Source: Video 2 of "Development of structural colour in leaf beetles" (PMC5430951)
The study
The authors follow how the cuticle of the green dock leaf beetle, Gastrophysa viridula, and its colour-producing multilayer form during development. They combine X-ray microtomography, electron microscopy, light spectroscopy and optical modelling. The stages considered run from egg through larva and pupa to imago (adult).

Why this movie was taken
It is part of the basic description of the life cycle, and covers metamorphosis from pupae to imagoes. Adults were collected in Cambridge, England, and reared in the lab; no genetic or drug treatment is described. It is an ordinary colour recording in a single panel, with no fluorescent marker, so colours are those of the animals as lit. Several objects lie on a pale background; the paper does not say what each one is. The footage covers 12 hours. The frame interval is not stated, and many frames are repeats (about 461 distinct of 2301). No clock or scale bar is visible in the first and last frames, and no scale is given.

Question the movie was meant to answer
What changes, if any, can be seen in the animals' form, colour and movement over this period, and in what order?

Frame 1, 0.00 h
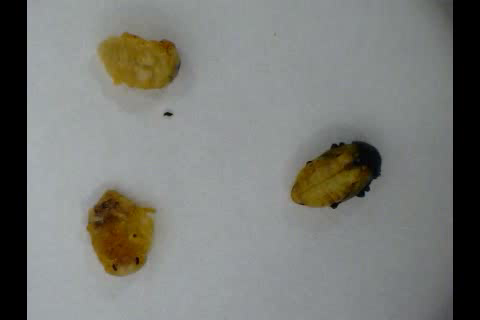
The animals are green dock beetles at the end of metamorphosis, when the epidermis has built an adult cuticle beneath the pupal skin. In beetles generally, the adult sheds that skin with its cuticle still soft and pale. Epidermal cells supply catecholamines, which laccase oxidises to quinones that cross-link cuticular proteins and, with melanin, harden and darken them. Adult green comes from interference in thin layers near the cuticle surface, and dark material beneath or within them would probably make it more visible by absorbing stray light. The movie can show when each body region darkens and gains colour, but not the layers themselves.

The three individuals appear to be at different stages. The most advanced is a newly emerged (teneral) adult: its head end and legs are already dark, while its elytra, meeting along a midline seam, remain yellow and translucent, with no metallic green. Tanning is therefore regional, and the elytra lag behind. The yellow probably comes from fat body and haemolymph showing through unpigmented cuticle.

The other two are probably pupae, pale and without exposed, closed elytra. One has a pair of small dark marks at one end, possibly early-tanning adult parts, though this view cannot identify them. Movement cannot be judged from one frame.

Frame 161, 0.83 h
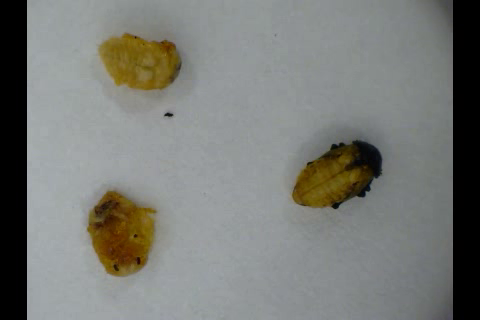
The teneral adult is still in the lag before its elytra tan: over about 50 minutes the wing covers stay yellow and translucent, with abdominal bands probably showing through them, while the head end and legs remain dark. The elytra look slightly duller, but not by more than the brightness varies between frames, so I would not call this the start of darkening. No metallic green appears. Elytral cuticle is therefore still clear enough to transmit the colour beneath, though laccase-driven cross-linking could be under way without enough pigment to see.

The adult stays in place with its legs held at its sides, without walking. Newly emerged beetles often rest while the cuticle stiffens, since soft cuticle gives muscles poor leverage, but stillness alone cannot prove that here. The two probable pupae also keep their shape and colour, and neither splits its skin. The paired dark marks on one do not spread, so they give no evidence yet of progressing tanning.

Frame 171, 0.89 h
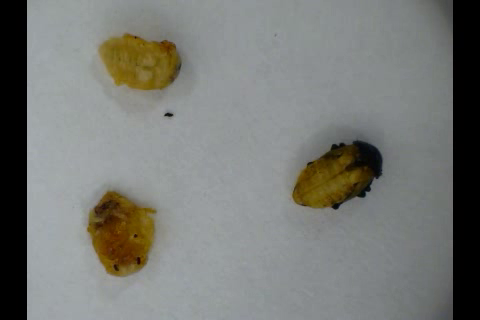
Nothing visibly advances in these four minutes: the teneral adult is still resting with untanned elytra, and slight differences in their brightness are no larger than the variation between neighbouring frames. The dark wedge between the elytral bases, probably the scutellum, does not spread back along the seam. That sharp, stable border suggests each cuticular plate tans on its own schedule, set by its underlying epidermis, rather than pigment diffusing backward from the head end. An interval this short is only a weak test of that.

The two probable pupae also hold their shape, with no sign of skin splitting. In the one with paired dark marks, crumpled dark material at the opposite end may be the shed larval skin, which leaf beetle pupae often keep on the abdominal tip. If so, the marks lie at the head end and could be eyes or mouthparts pigmenting beneath the pupal skin, but they do not change here.

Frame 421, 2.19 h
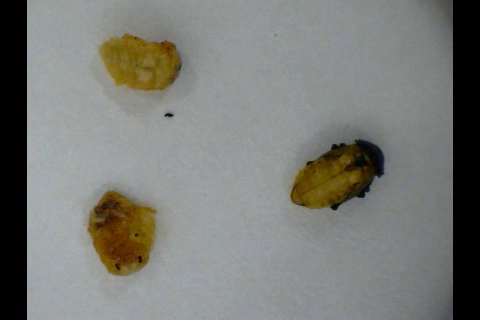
The teneral adult has shifted its posture rather than advanced its tanning. After holding still to about 1.97 h, by 2.19 h it has moved its dark pronotum and head slightly forward from the elytral bases, uncovering a pale band with the dark wedge, probably the scutellum, now standing apart behind it. The body also looks slightly longer. Thoracic muscles or a haemolymph pressure change could drive this; one shift cannot tell them apart. It does show that the joint is still flexible and the animal can move. The pale band is probably flexible joint cuticle, which typically stays lightly sclerotised, and it strengthens the idea that the dark plates tan as separate units.

The elytra remain translucent yellow without metallic green, so their visible pigmentation still lags by over an hour. In the probable pupa with paired marks, that end creeps by only about 2% of the body length, smoothly and without any jerk, so slow settling or drying is a better guess than a muscular flex. Neither pupa splits its skin or darkens.

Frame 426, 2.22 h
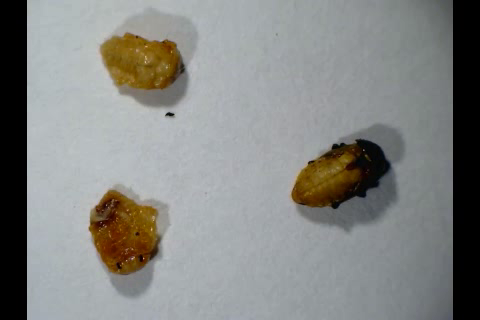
The animals show no clear developmental advance in these two minutes. The lighting switched to a harsher, directional lamp, so the browner elytra and blacker head end cannot be read as a burst of tanning: both pupae change tone at the same moment, and quinone cross-linking and melanin deposition would not jump together in three animals at different stages.

The new light does add one test. The teneral adult's elytra and the rear edge of its pronotum now give small whitish glints, so their surfaces are smooth enough to reflect, yet neither shows metallic green. The multilayer may be incomplete, or present but washed out over pale, scattering tissue. Because interference colour depends on angle, this view cannot separate those options.

The adult has not walked, and its legs are still tucked at its sides. The pale joint band is now mostly lost in darkness, through shading or a slight pronotal retraction. Neither pupa splits its skin.

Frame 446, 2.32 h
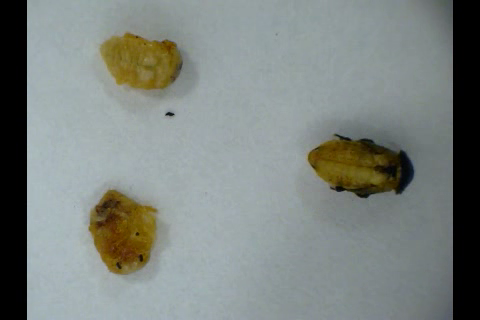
The teneral adult can now reposition its whole body while its elytra are still untanned. It rests until about 2.29 h, then by 2.32 h has turned by roughly 40-50 degrees and shifted less than a body length, with some legs reaching further out from its sides. The stepping itself falls between frames, but leg muscles pulling on already dark, probably stiffened leg cuticle would explain the turn. The pupae stay put, so the support was not simply jolted, although handling of the adult cannot be excluded. Locomotion therefore does not have to wait for the elytra, which suits limbs that tan first.

The elytra remain yellow and show no metallic green in the new orientation, but one turn under diffuse light is a weak test of the multilayer. The pale joint band reappeared as the softer light returned, before the turn, so its earlier loss was probably shading rather than pronotal retraction. Neither probable pupa splits its skin or visibly tans.

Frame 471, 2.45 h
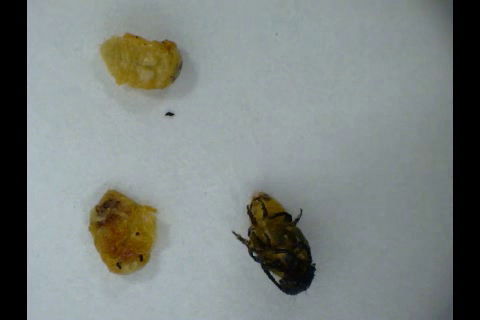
The teneral adult is now actively using its legs, but it ends up on its back. From 2.32 to 2.41 h it pivots progressively while the legs extend and change position, which supports self-driven movement in the earlier turn too. By 2.45 h it lies belly up, displaced by about a body length. The rollover itself is not captured, so lost footing is only probable and handling remains possible. Poor grip on the flat surface or weak leverage from still-soft cuticle could contribute.

The exposed underside adds to the tanning map: the legs, head and much of the ventral thorax are dark, while the abdomen behind them is largely yellow. This is a newly visible side, not sudden darkening. Early tanning of the thorax makes mechanical sense, since leg muscles anchor there, whereas the abdomen's cuticle has little visible pigment, like the elytra, which were still yellow at 2.41 h. Neither probable pupa moves, splits or darkens.

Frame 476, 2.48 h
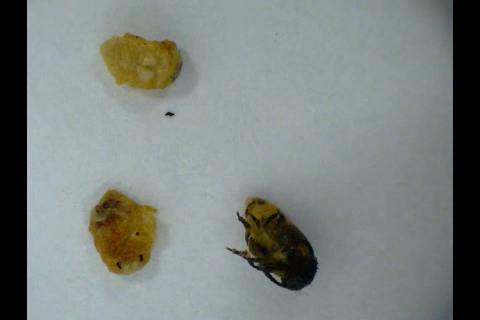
The teneral adult is probably trying to right itself, but it is still on its back after about two minutes. Its legs have changed position: the one that reached beyond the body on one side is now folded in over the belly, while two on the other side still reach outward. The body has pivoted only about 10 degrees, with the head end staying nearly in place. Flexor and extensor muscles are therefore moving the limbs without yet gaining enough purchase to turn the animal. In other beetles, righting needs a foothold or a push from the body or elytra. A smooth support and still-soft elytra could both hinder that, though the frames cannot separate them.

The moved legs refine my last note: the ventral thorax is a mosaic of dark plates and yellow areas, and some of its apparent darkness came from overlying legs. The yellow may be joint membrane or late-tanning plates. The outer faces of the elytra are turned down, so only their margins, olive beside the yellower belly, can be used to follow tanning. Neither probable pupa clearly changes.

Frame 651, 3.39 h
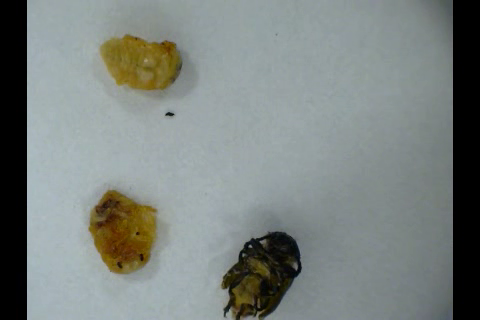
The teneral adult keeps struggling on its back without recovering its footing, at least in the frames available. From 2.48 to 3.09 h its head end swings through roughly half a turn, then by 3.39 h it swings partway back, while the legs repeatedly fold and reach. This reversing pivot suggests that the leg muscles produce force but find no lasting foothold. At 2.78 h the body is tipped partly onto its side with a foreleg extended, probably the nearest it comes to righting. Brief recoveries between frames could be missed.

The elytra are yellow to olive where they show beside the abdomen, with no metallic green, and by about 3.0 h one stands away from the body as a separate lobe. It is therefore gaping while still pale; active opening and slack closure of soft elytra are both possible. The elytra look duller by 3.39 h, possibly from early tanning, but the changing tilt and shade make that uncertain. The ventral abdomen stays mostly yellow, with a few dark spots near its tip and sides, possibly small plates tanning ahead of the surrounding cuticle.

Neither probable pupa splits, moves or darkens clearly.

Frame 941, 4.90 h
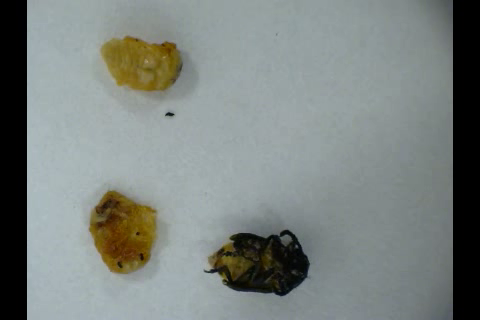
The teneral adult's elytra are now tanning visibly. Their exposed margins and undersides go from yellow-olive at 3.39 h to dark olive-brown by about 4.15 h and nearly black by 4.65-4.90 h. Shading is an unlikely cause, since the neighbouring abdomen stays yellow, both probable pupae keep their tone, and the darkening persists as the body turns. This supports my tentative reading that the duller elytra at 3.39 h were starting to tan. Quinone cross-linking and melanin deposition probably both contribute, though colour cannot separate them. The sharp contrast with the abdomen again fits local timing by each region's epidermis.

No metallic green shows, but the outer elytral faces are turned down, so the multilayer remains untested.

The adult is still on its back. It pivots roughly 60 degrees in one overall direction while its legs and a curved head appendage, probably an antenna, change position, so darker elytra have not yet brought successful righting. Neither probable pupa visibly advances.

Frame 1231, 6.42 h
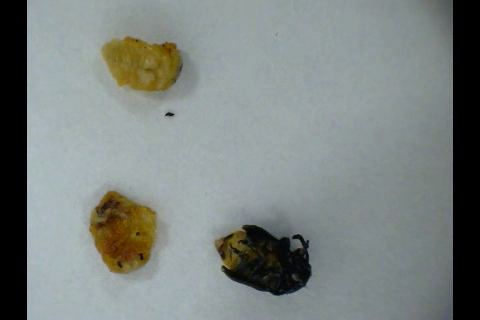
The teneral adult's elytra have passed their fast phase of visible tanning: already nearly black at 4.90 h, they change little afterwards. Pigment has probably built up enough to absorb most light, so further quinone cross-linking could continue unseen. The yellow patch on the ventral thorax is now starting to tan: its yellowness falls by about a fifth between 5.0 and 6.25 h, while both pupae hold their tone, although leg overlap may add to the change. The abdomen is still clearly yellow at 6.42 h, so its pale cuticle is not simply an hour or two behind the elytra. It may tan much later or stay flexible; in many beetles the belly must stretch for feeding and eggs.

Some hind- and mid-leg segments, olive over the belly in the last interval, look dark green to blue-green from about 5.1 h, clearest at 5.34 and 6.41 h. Dark cuticle behind a thin-layer reflector would make such a colour visible, so early structural colour is plausible, though dim light and camera colour could contribute. The outer elytral faces stay hidden.

The adult still fails to right itself. Its legs reach out at 5.15 h and fold over the belly by 6.42 h, while the body pivots only about 15 degrees. Fatigue or rest is possible, but sparse frames cannot show effort. Neither probable pupa splits or darkens.

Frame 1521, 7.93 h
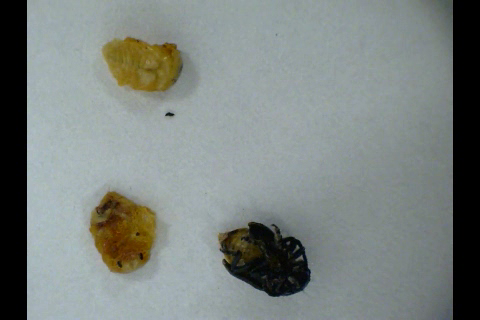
The teneral adult's tanning front is moving onto its underside. The yellow patch on the ventral thorax loses about half of its remaining colour and is largely dark by 7.93 h. The belly follows: still clearly yellow at 7.17 h, it turns ochre afterwards, and by 7.93 h its yellowness is about a quarter lower than at 6.42 h, while both probable pupae hold their tone. This looks like the gradual start of tanning in the belly, hours after the elytra became nearly black, with the thoracic patch ahead of it. Local control by each region's epidermis remains the simplest guess.

The adult is still working its legs on its back, which argues against lasting fatigue. Both hind legs, drawn over the belly at 6.92 h, reach well beyond the abdomen at 7.17 h, fold by 7.42 h, partly extend again by 7.68 h and are mostly drawn in at 7.93 h. With the legs away, the belly shows thin segmental lines and dark patches along its side and tip. The body pivots only about 10 degrees, so flexor and extensor muscles are moving the limbs without gaining a foothold.

Some leg segments still look green to blue-green, again compatible with structural colour but not proof of it. The outer elytral faces stay hidden, and neither probable pupa visibly advances.

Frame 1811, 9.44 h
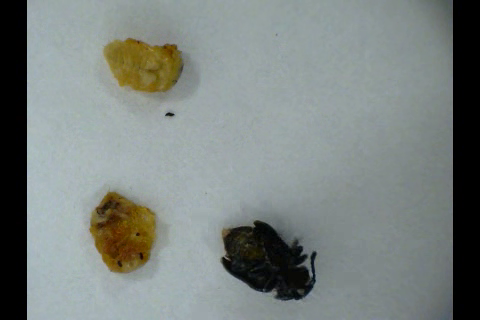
The teneral adult's abdomen is now in its fast phase of tanning. Its belly, already ochre at 7.93 h, turns browner through 8.69 h, and is dark across much of its surface by 9.44 h, leaving a dull yellow-brown centre and a pale tip; its yellowness falls by more than half over the interval. Both probable pupae hold their tone and the legs cover less of the belly at the end, so shade or overlap is unlikely to explain it. The elytra were nearly black by about 4.65-4.90 h, so the abdomen lags by several hours, which settles my earlier choice between late tanning and staying pale in favour of late tanning for much of it. Its epidermis probably supplies tanning precursors or active laccase later; the remaining yellow could be thinner, flexible cuticle.

The adult stays on its back, barely pivoting. Its legs reach out at 8.18-8.44 h, then draw in. The head end stretches forward repeatedly, at about 8.35, 8.57 and 9.44 h, with an antenna extended, showing that the anterior joints still move. The outer elytral faces remain hidden, and neither probable pupa visibly advances.

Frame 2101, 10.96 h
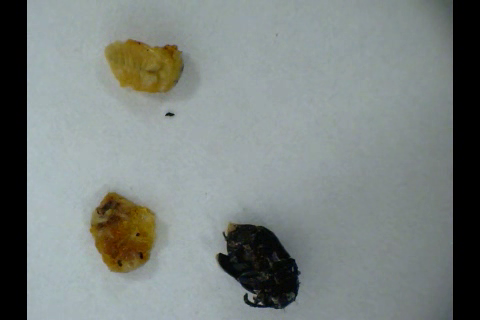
The teneral adult's belly is finishing its visible tanning. The yellow-brown centre left at 9.44 h shrinks and dulls through 10.20 h and is almost black by 10.45-10.96 h, while both probable pupae keep their tone. Overlying legs may hide some of it, but the exposed belly darkens too. My suggestion that this remaining yellow was flexible cuticle now looks wrong for most of it: more likely it was plate tanning last. The abdominal tip stays pale, so it could be membrane or a still later region.

The adult remains on its back but makes its strongest movement for hours. The head end, drawn in again within about a minute of 9.44 h, stretches far out at 10.02-10.06 h, opening the joint behind the prothorax, and bends and stretches again to about 10.16 h with legs and antennae extended. The body then lies about 20 degrees round from before. During this burst the elytron that had gaped on one side comes to lie flush with the abdomen, while the opposite one stands out further. A slight body roll would explain both changes at once, though folding of one elytron is possible. By 10.71 h a leg again reaches past the abdomen. The outer elytral faces stay hidden, leaving their metallic green untested. Neither probable pupa splits its skin.

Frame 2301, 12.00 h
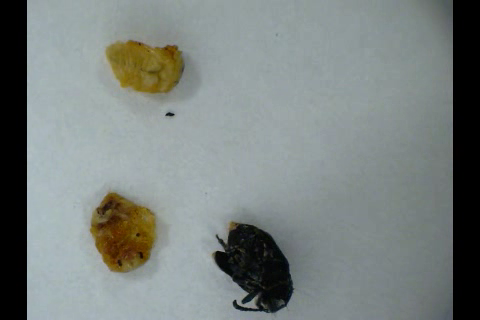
The teneral adult has reached a plateau in visible tanning but not in movement. Its belly was almost black at 10.96 h and changes little over the last hour, so any further cross-linking is hidden by pigment already present. The rear tip stays pale, as does the tip of the splayed elytron. These could be late-tanning cuticle, but at the rear protruding hind-wing membrane, which stays thin and pale in other beetles, is another possibility.

Leg muscles remain active: a leg loops out from one side at 11.31 h, and legs extend on both sides at 11.48-11.65 h. At about 11.83 h a notch opens behind the prothorax as the front end stretches or bends, and it closes again within a few minutes, showing that this joint still flexes after the plates have darkened. The beetle shifts slightly but ends on its back.

A leg near the head looks faintly blue-green, weakly supporting early structural colour, but the hidden outer elytra leave their metallic green unresolved. Neither probable pupa splits or tans, so the movie follows tanning after emergence, not emergence itself.

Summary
After emergence, a beetle's epidermis turns soft cuticle into armour. In insects generally, oxidised catecholamines cross-link its proteins, and with melanin they darken it. Here one teneral adult tans region by region. At 0.00 h its head end, pronotum and legs are already dark, but the elytra are translucent yellow. It rests for about 2.3 h, apart from a forward shift of the front end by 2.19 h, then turns and by 2.45 h lies on its back. Its legs keep working, but no lasting righting is seen. The elytra may begin to dull by 3.39 h and are nearly black by 4.65-4.90 h. A yellow patch on the ventral thorax then darkens, mostly between about 5.75 and 7.5 h. The belly browns gradually from about 7 h, fastest near 8 h, and is almost black by 10.45-10.96 h, leaving a pale rear tip. Movement continues to 12.00 h, with a strong stretch of the front end at about 10.0-10.16 h. The two probable pupae neither split nor tan, but both shrink slowly and steadily.

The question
The movie answers this partly. For one adult the colour order is clear: head end and most of the legs (before filming), elytra, ventral thorax patch, then abdomen. The frames at 0.00, 2.48, 4.90, 7.93 and 10.96 h show it. Movement comes before elytral tanning, since the adult turns at 2.32 h while they are still yellow. Its main change of form is posture: it ends belly up with one elytron splayed. Metamorphosis itself is not shown, because neither probable pupa emerges and the adult had emerged before filming. Metallic green on the elytra is unresolved, because their outer faces are hidden after about 2.45 h. Some leg segments look green to blue-green from about 5.1 h (clearest at 5.34 and 6.41 h), which suggests structural colour but does not prove it.

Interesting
First, the elytra and belly tan in separate episodes, several hours apart, with the thoracic patch between them. Each epidermal region may control its own precursor supply or laccase activity. In boll weevils, knocking down Laccase2 leaves the adult elytra, legs, thorax and ventral abdomen under-tanned (PMC7717984), so one enzyme could serve all these regions at different times. I am confident of the delay in this animal, but not of its cause. Regional laccase assays and timed RNAi, in several upright adults, would test it.

Second, an elytron stands away from the body from about 3.0 h, while still pale, and the one that gapes changes: the first lies flush after the movement at about 10.0-10.16 h, and the opposite one stands out to 12.00 h. So darkening did not simply lock one elytron open. Soft, loosely closed elytra pushed about by body roll are my best guess, with active opening or an emergence defect possible. My confidence is low. Comparing elytral closure in adults kept upright or inverted during tanning would help.

Third, the probable pupae are roughly 4% smaller across (6-9% less in outline area) at 12.00 h than at 2.25 h, and the folds of one look deeper. The same one also creeps and tilts by a few percent of its length, smoothly and without twitches. Water loss could explain this and the lack of progress, though tilting could mimic some of it. My confidence is moderate for the shrinkage and low for its cause. Weighing pupae at controlled humidity and scoring heartbeat and emergence would distinguish them.

